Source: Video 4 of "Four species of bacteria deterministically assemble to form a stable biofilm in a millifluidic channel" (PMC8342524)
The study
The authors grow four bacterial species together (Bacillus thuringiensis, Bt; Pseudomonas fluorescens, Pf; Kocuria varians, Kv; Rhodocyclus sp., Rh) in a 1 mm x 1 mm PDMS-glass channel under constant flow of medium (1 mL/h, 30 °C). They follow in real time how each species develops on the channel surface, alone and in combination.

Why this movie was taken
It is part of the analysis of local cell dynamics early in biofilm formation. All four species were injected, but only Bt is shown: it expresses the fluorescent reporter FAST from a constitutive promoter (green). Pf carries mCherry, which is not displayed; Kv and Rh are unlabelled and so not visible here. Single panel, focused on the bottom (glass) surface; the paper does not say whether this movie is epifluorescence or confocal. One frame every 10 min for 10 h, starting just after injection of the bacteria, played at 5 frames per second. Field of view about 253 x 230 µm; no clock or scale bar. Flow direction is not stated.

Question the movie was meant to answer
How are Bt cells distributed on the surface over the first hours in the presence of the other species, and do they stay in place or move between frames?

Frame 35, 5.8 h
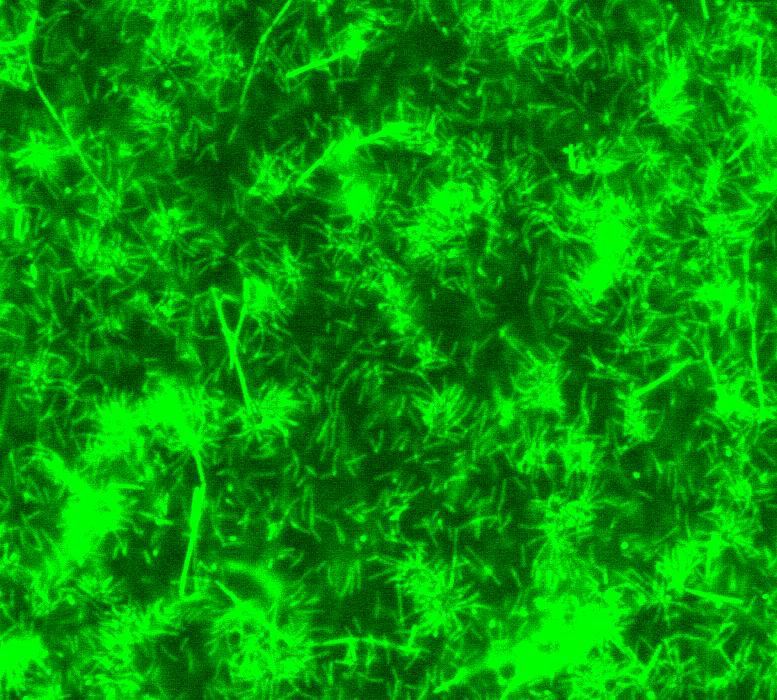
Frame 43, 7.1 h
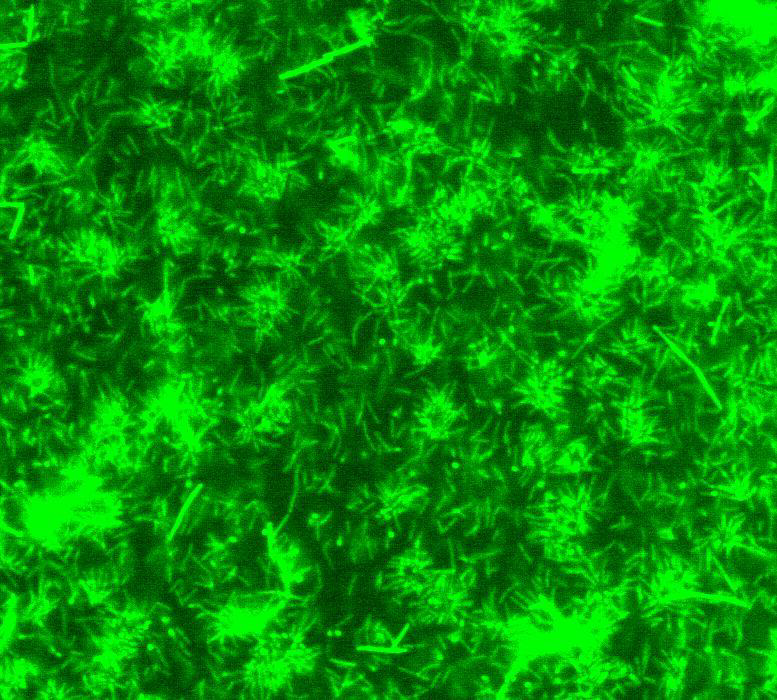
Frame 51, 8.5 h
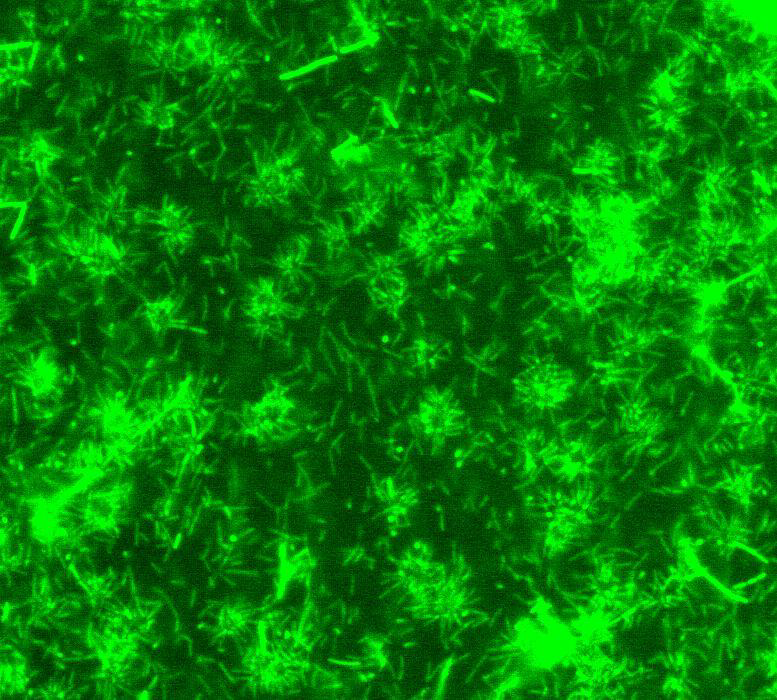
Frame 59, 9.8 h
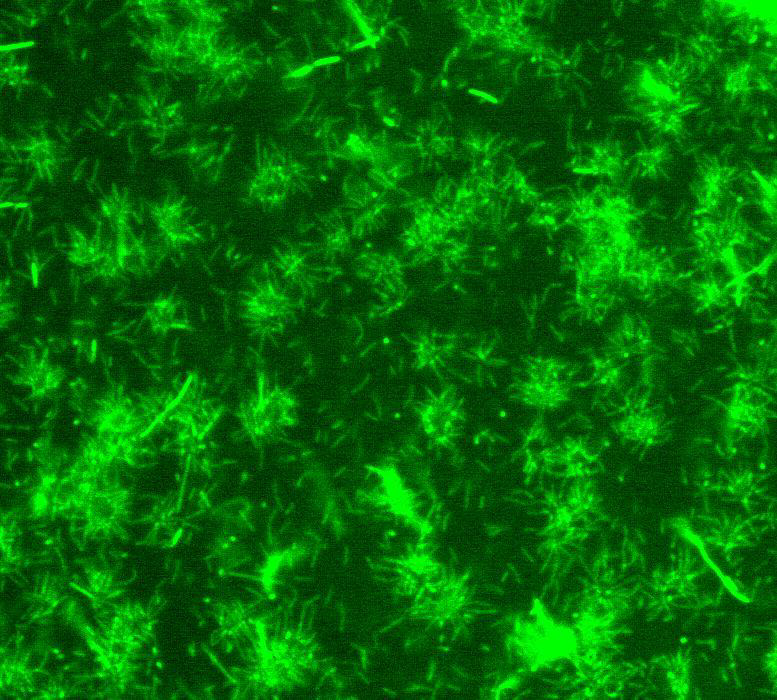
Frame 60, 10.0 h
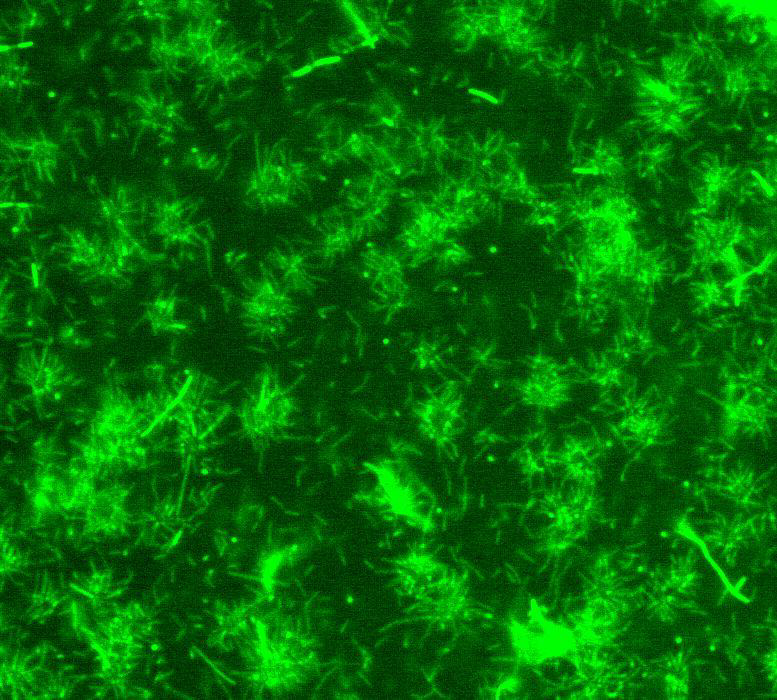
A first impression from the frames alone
An isolated Bt bundle seems to lengthen slowly in place from one fixed end, then leaves a bright stub where its far end stood. The frames show a stiff segment left behind when its thin upper part disappears by 5.9 h. Rough close-up estimates give about 12-16 µm at 5.9-6.3 h and about 23 µm at 8.1 h. The upper end and angle hardly change while the lower end moves outward. By 8.5 h most of the shaft has dimmed or gone, but a small bright stub stays near the former lower end until 10.0 h, with a small tuft around it. Earlier notes called the segment merely persistent. Inference: if this is growth, its length doubles in roughly 2-3 h, far slower than the early multiplication, and daughters are kept in line and pushed one way from an anchored end. The bundle would then be a natural in-place growth gauge during the decline. Alternatives are a tilted bundle settling into focus, strands sliding along each other, or cells added at the tip.

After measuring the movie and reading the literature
A stuck Bacillus bundle lengthens slowly, then breaks
One stiff bundle of Bacillus cells on the glass lengthened from about 15 to 24 micrometres in 2.3 hours, slowing as it went, until most of it vanished between two frames and left only the tip that had been moving outward; growth is the likely cause but was not tested directly.

The cause could not be tested directly: the bundle is saturated, and there is no z-stack or membrane stain. The one further test that could be run, width over time, came out mixed: the bundle thins by 8-20%.

What is seen is one stiff Bt bundle that lengthened from 14.8 µm (frame 36) to 24.3 µm (frame 50), in small steps of at most 1.4 µm. It slowed: the equivalent doubling time was 1.7-2.2 h in the first half and 3.2-5.5 h in the second, across five thresholds. Seven early chains doubled in a median of 0.74 h, so the bundle was several times slower. Drift is too small to explain this.

Growth is the best explanation, at about 70%. A constant mass of sliding strands should thin by about 40%, more than measured, but sliding may contribute. A tilting rod should have a strongly blurred tip; one clean early frame shows a sharp one, while two neighbouring frames are spoiled by crossing cells.

In the main movie, 4 of 5 structures that I picked by eye lengthened by more than 20%; a bar fragment changed by only about 3%. Their rates differed. A thin strand below an aster was fast at 8-10 h, when the target had already slowed. This speaks against a shared slowdown and against using such bundles as a growth gauge.

The first reader's anchor is also not shown. Most of the bundle was lost between frames 50 and 51, and the piece that stayed, without growing, was the outward tip. A second bundle moved out at both ends and vanished without a stub.

With Bt alone (Video 5), one bundle lost both arms in one frame interval and left a static segment. Its earlier lengthening is weak once contrast is allowed for.

The text passages read and Figs 3-8 show no bundle lengths. They report a GFP/FAST split at 5 h, taken as oxygen depletion. Mean Bt signal there rises until about 9 h, later than the brightness peak of this field (5.9 h), so depletion remains an untested cause.

Adherent filaments that elongate under flow and fragment are published, as is chain growth slowed by nutrient limitation. What remains is one measured case in Bt. Unsaturated data, z-stacks, a membrane stain and a survey of all bundles would decide it.

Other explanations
Strands sliding along each other, alone or mainly (about 17%): constant mass predicts about 40% thinning at 1.64-fold length; 8-20% was measured. Falling background (103 to 82) would itself narrow a thresholded bundle, so part of this thinning may be optical. Not excluded, because the bundle is saturated and its strands unresolved.

Cells joining the tip (about 6%): jumps of several µm expected; increments are at most 1.4 µm per frame in single-frame steps. Short or partial additions are not excluded.

Constant-length bundle tilting into focus (about 4%): a 24.3 µm rod projecting to 14.8 µm puts the tip about 19 µm up (geometry), which NA 0.45 should blur. Frame 37 lower edge is 0.65 µm, but edge widths in frames 36 (3.8 µm) and 38 (2.5 µm) are larger, apparently because of crossing cells.

Drift, scaling or threshold effect (about 3%): y drift under 1 px against 20 px of lower-end movement; falling brightness would shorten the object; five thresholds agree.

For the final loss: breakage and detachment is favoured over lysis or loss of fluorescence, but with one frame per 10 min this is inference. The stub may be stuck to an unseen Kv cell in the main movie; Kv was absent from the Video 5 case.

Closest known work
Nearest: PMC6274349 (opened): adherent filamentous E. coli elongate in place under flow in a microchannel (doubling about 30-37 min), reach a terminal length, and fragment without aztreonam. Same: in-place lengthening under flow, an end to growth, fragmentation. Differs: single drug-induced E. coli filaments.

PMC8264430 (opened): Leptothrix chain length used as growth measure in a microchamber; nutrient limitation greatly lengthens its doubling time. Differs: sheathed species, imposed depletion.

PMC4403855 (opened): B. subtilis bundles of aligned chains push outward by division at a colony edge. Differs: solid surface, no flow.

PMC6533293 (opened): growing B. subtilis chains move outward axially and buckle. Differs: agar.

PMC5633148 (opened): B. cereus chains lengthen with glucose in late exponential/transition phase. Differs: batch culture.

PMC3445799 (abstract opening only): B. mycoides filaments make up bundles.

Left as new: only the case itself, one Bt bundle in a mixed-species flow biofilm with a measured slowing curve and a non-growing stub.

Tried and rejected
Integrated intensity as a growth test: saturated. My earlier statement that width does not fall: withdrawn, it falls 8-20%. Video 5 as a firm repeat: weakened, because at half-peak contrast the lengthening is small and noisy. Automatic line search for the thin strand: caught the target in frames 45-50 and merged with another object in 51-55; only frames 56-60 (17.3 to 20.6 µm) are usable, earlier lengths by eye. Short bar: most of its lengthening was done by about frame 54 and its measured width swells at frames 52-53, apparently from neighbours. Upper bar length in frames 36-45: clipped by the measuring box, not used. Low thresholds merged the target with neighbours before frame 43. First script failed on an import and gave no data.

